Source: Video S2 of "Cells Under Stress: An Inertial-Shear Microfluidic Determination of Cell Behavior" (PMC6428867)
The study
The authors send single cells through a microfluidic cross-flow (extensional flow) junction, where opposing streams meet at a stagnation point, and measure cell shape with a high-speed camera. They vary flow rate and medium viscosity to compare inertia-dominant and shear-dominant flow.

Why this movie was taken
It is an example from the flow-rate series in the inertia-dominant regime. Untreated HL60 cells (human leukemia line, non-adherent) are suspended in medium of about 1 cP, at a flow rate of 400 µL/min if this is Video S2. Single-panel brightfield, no fluorescent marker, 10x objective. The cross is the channel junction in PDMS; channels are 35 µm wide and 25 µm high. Recordings in the study used 7500 to 260,000 frames per second; the rate for this movie is not stated, and there is no printed clock or scale bar.

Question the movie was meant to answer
What happens to the shape and integrity of a cell as it passes through the junction at this flow rate?

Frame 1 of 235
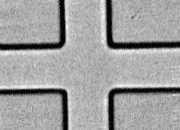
HL60 cells are leukemic promyelocyte-like cells that live in suspension, so at rest they round up: cortical actomyosin tension pulls the surface toward a sphere around a large nucleus, and membrane folds hold spare area. They are typically about 12 µm across, roughly a third of the channel width here. In this device two opposing streams collide at the centre of the cross and leave through the other two arms. A cell carried in should decelerate near the stagnation point, be compressed along the inflow axis and be stretched along the outflow axis. If 400 µL/min is the total flow, the medium moves at several metres per second, so loading lasts perhaps tens of microseconds. That is too brief for signalling or actin remodelling, so the cell's response should be mostly passive, set by cortex, cytoplasm, nucleus and membrane reserve. In thin 1 cP medium, fluid inertia should dominate the load over viscous shear. The test is how far the cell deforms, and whether it recovers or ruptures.

No cell has arrived yet: all four arms and the junction contain only medium, with no refractile cell body or visible debris. Without particles the flow itself cannot be seen, so this frame does not reveal which arms are inlets.

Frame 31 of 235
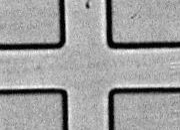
The first HL60 cell arrives with a small attached bump, which the cross-flow pulls off, while the cell body deforms only mildly. In the inlet the cell is nearly round, about 12 µm across, with a 2–3 µm projection on the side facing one outlet. At the junction mouth the projection is gone from the cell, and a thin strand about 9 µm long lies just ahead in that outlet; a frame later it is about 20 µm ahead of the cell. The bump was there before the junction, so the stagnation flow detached it but did not make it. It could be a bleb, an apoptotic body or adhering debris; brightfield cannot tell.

The cell body is flattened slightly along the inflow axis, turns into the same vertical arm, and becomes lopsided and pointed, about 15 by 10 µm. The load is probably uneven because the cell passes to one side of the stagnation point, which it leaves without pausing. Its rim is continuous, so the cortex and main membrane appear to hold. It leaves view still distorted, so recovery is not captured.

This path makes the horizontal arms inlets and the vertical arms outlets. Some fifteen frames later a dark particle enters from the opposite inlet and leaves by the other outlet; it is background debris, not part of this cell.

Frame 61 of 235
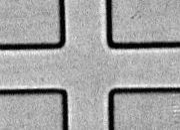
A second HL60 cell passes close to the stagnation point and is squeezed along the inflow axis, then drawn into a long-tailed teardrop. It arrives almost perfectly round at about 13 µm, and within one frame becomes a smooth oval, about 17 by 9 µm. It stays in the junction for a few frames, lengthening to about 22 µm, then reaches about 30 µm in the outlet, with a thin tail trailing toward the junction.

The front is probably pulled ahead by faster outflow while the rear lingers near the stagnation point. The nucleus, usually stiffer, probably sits in the wide body, while cytoplasm and unfolded membrane feed the tail.

The cell also swings across the outlet midline: about 5 µm past it, back to the other side, and across again in almost every frame, while its tail slants one way and then the other. Inertial swirl about the outflow axis could do this, or a damped overshoot.

The outline stays continuous and gross rupture is not seen. The faint speck beyond the tail is not a shed fragment: it entered behind the cell through the same inlet, as did a darker particle that overtook the cell. A knob at the tail tip as it leaves is probably that speck catching up. Recovery is unseen. A later particle comes from the opposite inlet.

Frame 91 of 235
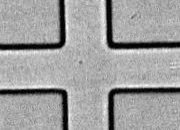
A third HL60 cell arrives nearly round and leaves pointed, so the cross-flow itself produces the shape change. In the inlet the cell is about 11 µm across with an even rim, the resting shape its cortical tension would hold. It is still only slightly elongated as it reaches the junction centre. It then turns toward an outlet and lengthens to about 14, 17 and 18 µm over three frames, while its narrow width falls to about 8.5 to 9 µm. The rear is drawn to a point toward the junction and changes its slant between frames as the cell leaves.

This cell stretches less than the second, which reached about 30 µm with a thin tail. It is smaller, and it leaves the stagnation region within about two frames, so it is probably loaded for less time; a stiffer cortex is also possible.

The rim is unbroken and no fragment appears in its wake. Recovery is again unseen, because the cell leaves view still pointed.

The small particle now in the junction is debris: it entered from the opposite inlet after the cell had gone.

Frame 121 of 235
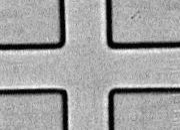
A fourth, larger HL60 cell is flattened and stretched to about one and a half times its resting length, keeping a continuous rim. In the inlet it is about 17 by 15 µm. At the junction mouth it is already shortened along the inflow axis, about 19 by 12.5 µm, and one frame later it is a smooth ellipse about 24 by 11 µm. If volume is conserved, its unseen depth stays near 15 µm, as expected when the flow compresses one axis and extends another, and the surface grows by only about 8%, which membrane folds could supply.

Entering the outlet it stays near 24 µm long but looks about 1 µm wider, with both ends tapering. Rolling to show a broader face, or early relaxation across the width, could explain this. It leaves with an angular rear and no thin tail.

Greater size should expose this cell to larger flow differences than the third, and it strains more; perhaps it is later in its cycle. It moves through without lingering, which may be why no tail forms. The body also crosses the junction midline and returns.

The rim looks unbroken, and recovery is again missed. A speck travels ahead of the still-round cell, so it was not shed at the junction. Only medium remains now.

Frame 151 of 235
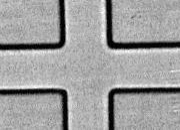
A fifth HL60 cell is only weakly deformed, probably because it is turned aside before reaching the strongest stretch. In the inlet it is about 15 by 13.5 µm, longer along the flow. At the junction mouth this reverses to about 13 by 15 µm, the direction expected when the front slows against the opposing stream while the rear is still pushed forward. Natural irregularity or rolling could look the same, and one frame later, near the centre but already displaced toward an outlet, it looks round again.

It then tapers in a single frame to about 18 to 19 by 12 µm, with a sharp corner at the rear and a rounded flank. Two frames running show this D shape, with the corner first on one side and then on the other. A bent cell rolling about the outflow axis would do this; alternating side load on a compliant rear is another possibility. Cortical tension and cytoplasmic viscosity probably limit the strain, since it forms no tail.

The rim is continuous, with mottled contents inside, and the cell leaves still tapered, so recovery is unseen.

A speck was already in the outlet ahead of the cell. Another appears later, but it enters from the opposite inlet, so it is debris rather than a fragment. Only medium remains now.

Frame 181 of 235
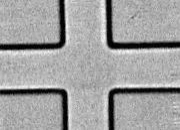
A sixth HL60 cell appears to lose a small piece as it turns at the junction, while its main body stays intact. In the inlet it is about 15 by 12 µm, and at the mouth about 14 by 12 µm, with no separate particle near it. One frame later an elongated fragment about 6 by 3 µm lies just behind the cell, where the cell had been, and a small stub on the cell's rim faces it. The fragment goes to the opposite outlet while the cell turns down the other, the stub stretching into a faint thread that trails from its rear. The most likely reading is that outflow in opposite directions pulled apart a bleb, a membrane process or material stuck to the cell. A particle at another depth, hidden behind the cell until then, is less likely but cannot be excluded.

The body is stretched along the outflow axis to about 18 by 10.5 µm, tapering toward the junction. If it is circular in section, that volume fits a resting sphere of about 13 µm, so no large loss of contents is apparent. Membrane folds probably supply the extra surface. The rim looks closed, although a small membrane wound could not be seen.

The cell has no thick tail, and leaves view without recovery being seen. Afterwards only medium remains.

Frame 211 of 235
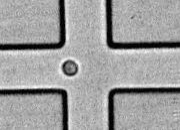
A seventh HL60 cell has reached the junction mouth still close to its resting sphere, so most of the deformation probably happens deeper in the cross-flow. It measures about 13 µm along both axes, with a continuous rim and mottled interior, although its centre is only about 14 µm upstream of the junction centre. Cortical tension probably still holds the sphere here: the cell largely moves with its fluid, and compression should rise steeply once the opposing stream slows its front. Cytoplasmic viscosity may also delay visible strain.

The fifth cell, at a similar entry position, was slightly flattened; this round cell leaves natural irregularity a stronger alternative to early loading there. Its near-midline path should bring it close to the stagnation point, where it would dwell longest and could be strained most, but that has not been seen yet.

Before it arrived, only medium was visible, with no clear specks or fragments lingering after the sixth cell.

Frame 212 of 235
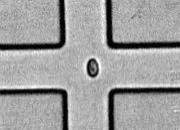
The seventh HL60 cell is now flattened along the inflow axis and extended along the outflow axis, supporting the idea that strain rises steeply only deep in the cross-flow. Within one frame it changes from a 13 µm circle to a smooth oval, about 10 by 16 µm. Its front probably brakes against the opposing stream while its rear is still driven forward, and cytoplasm is displaced sideways as the cortex yields and membrane folds open.

Volume would be conserved if its unseen depth stayed near 13 to 14 µm, as expected for roughly planar stretching. The continuous rim gives no sign of rupture.

The cell has advanced about 19 µm, ending some 5 µm beyond the geometric centre yet still on the inlet midline. Inertia may have carried it past the stagnation point, or unequal inlet flows may have shifted that point. It has not yet turned into either outlet, so strain may still be increasing.

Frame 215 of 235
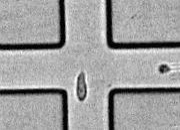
The seventh HL60 cell lingers near the stagnation point before the outflow draws it out, so its largest strain here builds after the first compression. The cell reverses by about 5 µm toward the junction centre, making inertial overshoot more likely than a displaced stagnation point. During that return its width rebounds from 10 to 12 µm while its length stays near 16 µm. It may relax briefly as the opposing push eases, or roll about the outflow axis and show a broader side; its weakened rim suggests a depth change. In other cross-slots, inertia produces vortices along that axis.

The cell then lengthens to 21 µm and, entering the outlet, 25 by 8.5 µm. Its wide front probably carries the nucleus, while its rear tapers toward slower fluid. At constant volume, this needs about 15% more surface, probably from membrane folds, since bilayers tolerate only a few percent stretch. The rim remains continuous.

A compact dark body, perhaps a small cell, follows in the opposite inlet.

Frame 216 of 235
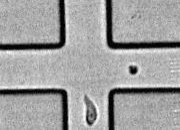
The seventh HL60 cell gains speed down the outlet but stretches little further, so the steepest extension is probably behind it. Both ends advance about 20 µm while the cell lengthens only from 25 to about 27 µm, with its wide part near 9 µm. Along a channel of constant width the flow no longer accelerates strongly.

Its body also swings about 8 µm sideways toward the outlet midline while its rear tip shifts less, turning the straight taper into a curved tail. Uneven flow across the outlet probably bends the thin, compliant rear. Inertial swirl is one candidate, streamlines curving off the corner another. A dark spot stays in the wide front, so some contents travel with the body. The rim remains continuous, and recovery has not begun.

The opposite inlet's dark body advances about 26 µm. It is compact, about 8 µm wide and unstretched: possibly a shrunken, dying cell or debris, although defocus could also darken it.

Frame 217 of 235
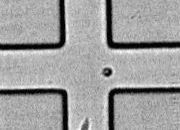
The seventh HL60 cell is still tapered as it leaves, but the tilt of its rear has reversed, which favours inertial swirl in the outlet over a simple curve off the corner. Its tip advances about 20 µm, as before, and barely shifts sideways, while the part just behind it now slants toward the opposite wall. A curved cell rolling about the outflow axis would show this flip; lateral shear bending the thin, compliant rear is an alternative. The rear rim remains continuous, but the front is outside the view, so total strain and recovery cannot be judged.

The compact body in the opposite inlet advances about 23 µm to the junction mouth, slightly less than before, and stays round at about 8 µm, like the seventh cell at a similar position. Its centre has brightened, probably because a refractile sphere has changed depth or turned. That makes its earlier darkness weaker evidence for a dying cell; a small cell or dense debris both remain possible.

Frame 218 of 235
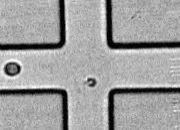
The compact body is turned straight toward the outlet the seventh cell took and stays compact, unlike that cell, which flattened and lingered. It entered about 3 µm off the midline, so the flow probably carries it around the stagnation point; it covers about 15 µm this frame, down from 23. Its small size, about 8 µm, should also expose it to smaller flow differences, and it may be stiff, so its roundness does not by itself identify it. Its rim now looks open on one side. Rolling or a depth change could do this, so membrane rupture is only a possibility.

The seventh cell has left, its recovery unseen. An eighth HL60 cell arrives on the midline of that cell's inlet, with an unbroken rim, about 13.5 µm along the flow and 11.5 µm across. Channel shear may already lengthen it slightly, opposite to the compression expected ahead, though natural irregularity or slight motion blur is as plausible. Its central path makes it a good second test of strain at the stagnation point.

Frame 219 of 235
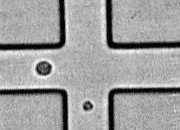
The compact body leaves through the outlet without lasting deformation, so its small size, its quick path around the stagnation point or its stiffness probably protected it. It advances about 20 µm, up from 15 and similar to the seventh cell's exit speed, yet stays round at about 8 µm with no tail. Its rim, open on one side a frame ago, now looks closed. This favours rolling or a depth change over rupture, though brightfield cannot test membrane permeability. It still could be a small cell or dense debris.

The eighth HL60 cell remains near its resting shape, about 13 by 12 µm, after advancing about 26 µm along the inlet midline. Any rounding since the last frame is within measurement error. Its cortical tension is probably still sufficient here, some 36 µm upstream of the junction centre, where it largely moves with the medium. Its rim is continuous, and its interior looks more mottled, perhaps as the cell turns or shifts in depth.

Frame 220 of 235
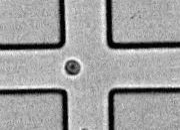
The eighth HL60 cell reaches the junction mouth almost perfectly round, so its cortex and cytoplasm still limit strain about 12 µm upstream of the junction centre. Having measured about 13.5 by 11.5 µm when it arrived, it is now close to 13 by 12.5 µm. If its slight inlet elongation was real, early compression along the inflow axis, or release from channel shear, may be cancelling it; rolling or measurement error could account for so small a change. Its advance drops only slightly, from about 26 to 24 µm, so most of the braking still lies ahead.

The seventh cell was also round at a similar position, one frame before it flattened, which supports a steep rise in load near the centre. The eighth cell's rim is continuous; a dark central spot now stands out, perhaps a nuclear feature or a lensing effect after a depth change.

The compact body is leaving down the outlet, with only its near edge in view.

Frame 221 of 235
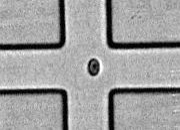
The eighth HL60 cell now repeats the seventh's flattening, so the abrupt compression near the stagnation point looks reproducible for a cell on a central path. Within one frame it goes from nearly round to a smooth oval, about 10 µm along the inflow axis and 15 µm along the outflow axis. The opposing stream probably brakes its front while its rear keeps coming; its advance falls from about 24 to 17 µm. Cortex and cytoplasm yield passively, and volume would be conserved if its unseen depth is near 14 µm.

The cell also ends about 5 µm past the junction centre, like the seventh. Inertial overshoot remains likely, but both cells came from the same inlet, so a slightly shifted stagnation point could contribute; a reversal next would favour overshoot.

Its even, symmetric outline shows that neither outlet has yet drawn it out. The rim is continuous and the dark internal spot persists, so there is no sign of rupture. The compact body has left.

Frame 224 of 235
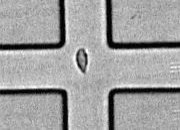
The eighth HL60 cell swings from side to side near the stagnation point while being drawn toward one outlet, strengthening the case for inertial swirl about the outflow axis. From 5 µm past the junction centre it reverses to about 1 to 2 µm upstream, crosses again, then returns to about 4 to 5 µm upstream. A fixed, displaced stagnation point does not explain this; damped inertial overshoot remains possible.

Its projected width goes from 10 to 13 and back to 10 µm, while a dark rim patch switches sides. A flattened cell rolling roughly a quarter turn would show its hidden 14 µm face, so the widening need not be elastic recovery.

Outward motion starts slowly, then quickens as the cell lengthens from 15 to 19 and 21 µm and its trailing end sharpens. At constant volume this needs about 10% more surface than a sphere, probably from membrane folds. The rim shows no clear rupture.

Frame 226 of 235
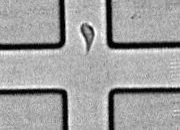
The eighth HL60 cell becomes a teardrop as the outflow draws it out, with its front continuing to outrun its rear. The front advances about 9 then 12 µm, the rear only 6 then 10 µm, so the cell lengthens from 21 to 24 and about 26 µm. The stretching gap is narrowing, as expected where the flow becomes more uniform inside the outlet.

The cell crosses to the outlet midline while its rear tilts one way and then back, and the dark rim patch switches sides each time. Repeated reversal fits a bent cell rolling in an inertial swirl better than one damped overshoot, although lateral shear could still bend the thin tail.

The body broadens to about 11 µm as the rear thins. Rolling may expose a wider face, or cytoplasm may be shifting forward around the nucleus. The tail tip fades but stays attached, probably thin or out of focus, and no fragment or clear rupture is visible.

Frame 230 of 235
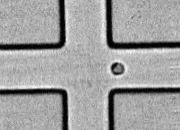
The eighth HL60 cell stops lengthening as it moves down the outlet, consistent with the stretching flow being largely confined to the junction. Its front and rear both advance about 12 to 13 µm, leaving it near 25 µm long. The rear then moves about 15 µm as the cell leaves. The tail is still pointed, so it has not visibly relaxed, but the front is out of view by then. The body's slant and dark rim flip sides again, which still fits a bent cell rolling in an inertial swirl, though frame spacing hides the true rate. No fragment is visible in its wake, and recovery remains unseen.

A ninth HL60 cell arrives on an inlet midline, nearly round at about 11 µm with a continuous rim. It advances about 24 to 25 µm per frame and shows no clear shape change some 24 µm upstream of the junction centre. Its cortex still holds the resting form, as expected before strong braking. Its smaller size should lower the flow difference across it, a useful comparison with the eighth cell.

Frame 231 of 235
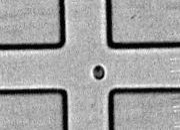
The ninth HL60 cell is braking and flattening on approach, which narrows where compression begins: the seventh and eighth cells were still round 14 and 12 µm upstream of the junction centre, but this one is already oval about 10 µm upstream. It goes from about 11 µm and nearly round to about 9.5 by 12 µm, shortened along the inflow axis. Its front is probably slowing against the opposing stream faster than its rear. Cortex and cytoplasm yield passively, and volume is conserved if its unseen depth stays near 11 to 12 µm.

Its advance drops from about 25 to 16 µm, an earlier slowdown than the eighth cell showed. A smaller cell has less inertia and should follow the decelerating medium more closely, though a different depth in the channel could also explain it.

The cell has moved about 3 µm toward one outlet, so it may bypass the stagnation point and dwell there less. Its rim is continuous; the darker interior probably reflects a depth change or rolling.

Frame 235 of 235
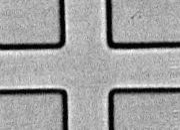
The ninth HL60 cell deforms much less than the eighth, probably because it is carried off to one side of the stagnation point and spends little time in the strongest stretch. It turns into the outlet at once, moving about 10, 20 and then 21 µm along it per frame, without the long pause of the seventh and eighth. Its length only rises from 12 to about 14 µm, its rear pointed toward the junction but without a drawn-out tail. Smaller size or a stiffer cortex could also contribute.

The cell passes the junction midline by about 4 µm and returns, while its pointed rear and dark rim patch switch sides. This again fits inertial swirl. Its width grows from 10 to 11 µm, so rolling may expose a broader face; a depth near 9 µm would conserve volume.

Its rim stays continuous, it sheds nothing visible, and only medium remains. The movie thus shows rapid, path-dependent deformation of cell bodies that stay whole, with a small piece lost from the first and sixth cells, but not recovery or membrane permeability.

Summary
HL60 cells float free; cortical tension keeps them round, while membrane folds store spare surface. Here two opposing streams brake each cell at the junction, compress it along the inflow axis and stretch it into an outlet. The frame rate is unknown, so times are frame numbers. If 400 µL/min is the total, the 22–26 µm inlet steps suggest only microseconds per frame, too brief for active remodelling.

Nine cells cross. The first (frames 2–8) loses a small attached bump. The second (38–48) becomes a teardrop about 30 µm long. The third (79–86) reaches about 18 µm and the large fourth (111–116) about 24 µm. The fifth (129–134) is only tapered; the sixth (152–157) appears to shed a small fragment. The seventh was round at 211, an oval of about 10 by 16 µm at 212 and a teardrop of about 25–27 µm at 216. The eighth repeated this from 221, reaching about 24–26 µm at 226. The ninth (228–234) reached only about 14 µm. At 235 only medium remains.

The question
The movie answers the shape question clearly and the integrity question only partly. Cells arrive nearly round and flatten abruptly near the stagnation point (40–41, 211–212, 220–221). The three that linger there, the second, seventh and eighth, become long teardrops; all came from the same inlet. Cells turned aside sooner end as shorter ovals or pointed shapes, so deformation depends on path as well as on the cell. All nine main bodies keep continuous outlines, so gross rupture is not seen. Two cells do lose small pieces: the first loses a bump it carried in (4–6), and the sixth leaves a fragment of about 6 by 3 µm beside a stub on its rim (154–155). Other specks that could be traced came in through the inlets. Small pores, permeability and later death cannot be judged in brightfield. Cells leave still deformed, so recovery is unseen.

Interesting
First, cells swing across the outlet midline and their tilt or dark rim patch switches sides (41–47, 133–134, 215–217, 221–230). Debris of only 3–4 µm, which should follow the medium closely, also swings (26–31, 90–95), favouring swirl in the fluid over a property of the cells. In simulations of rigid spheres at Reynolds number 120 and height-to-width ratio 0.6, a vortex along the outlet axis makes particles entering near the centre oscillate (PMC10372015); this channel, at 400 µL/min total, would be near 110 and 0.7. I am fairly sure of the swirl, less sure that the cells roll. Tracer beads, an off-centre nuclear dye and a second viewing angle would test this.

Second, the first and sixth cells lose pieces although their bodies strain only modestly (4–6, 154–157). Blebs or loosely attached material may fail well before the cell body does. The first detachment is clear; the second is likely, and what the pieces are is unknown. A membrane dye, annexin V and a dye that enters only wounded cells would show whether they are membrane-bound and whether the cell is opened.

Third, the rear thins into a tail while the front stays broad (44–48, 215–217, 225–228). The stiff nucleus may hold the front wide while folded membrane supplies the tail. The shape is clear; the mechanism is a guess. Nuclear and membrane dyes, with latrunculin or membrane-unfolding swelling, would test it. A compact body of about 8 µm crossed without lasting deformation (215–220); whether it is a small cell, a dying one or debris cannot be said.

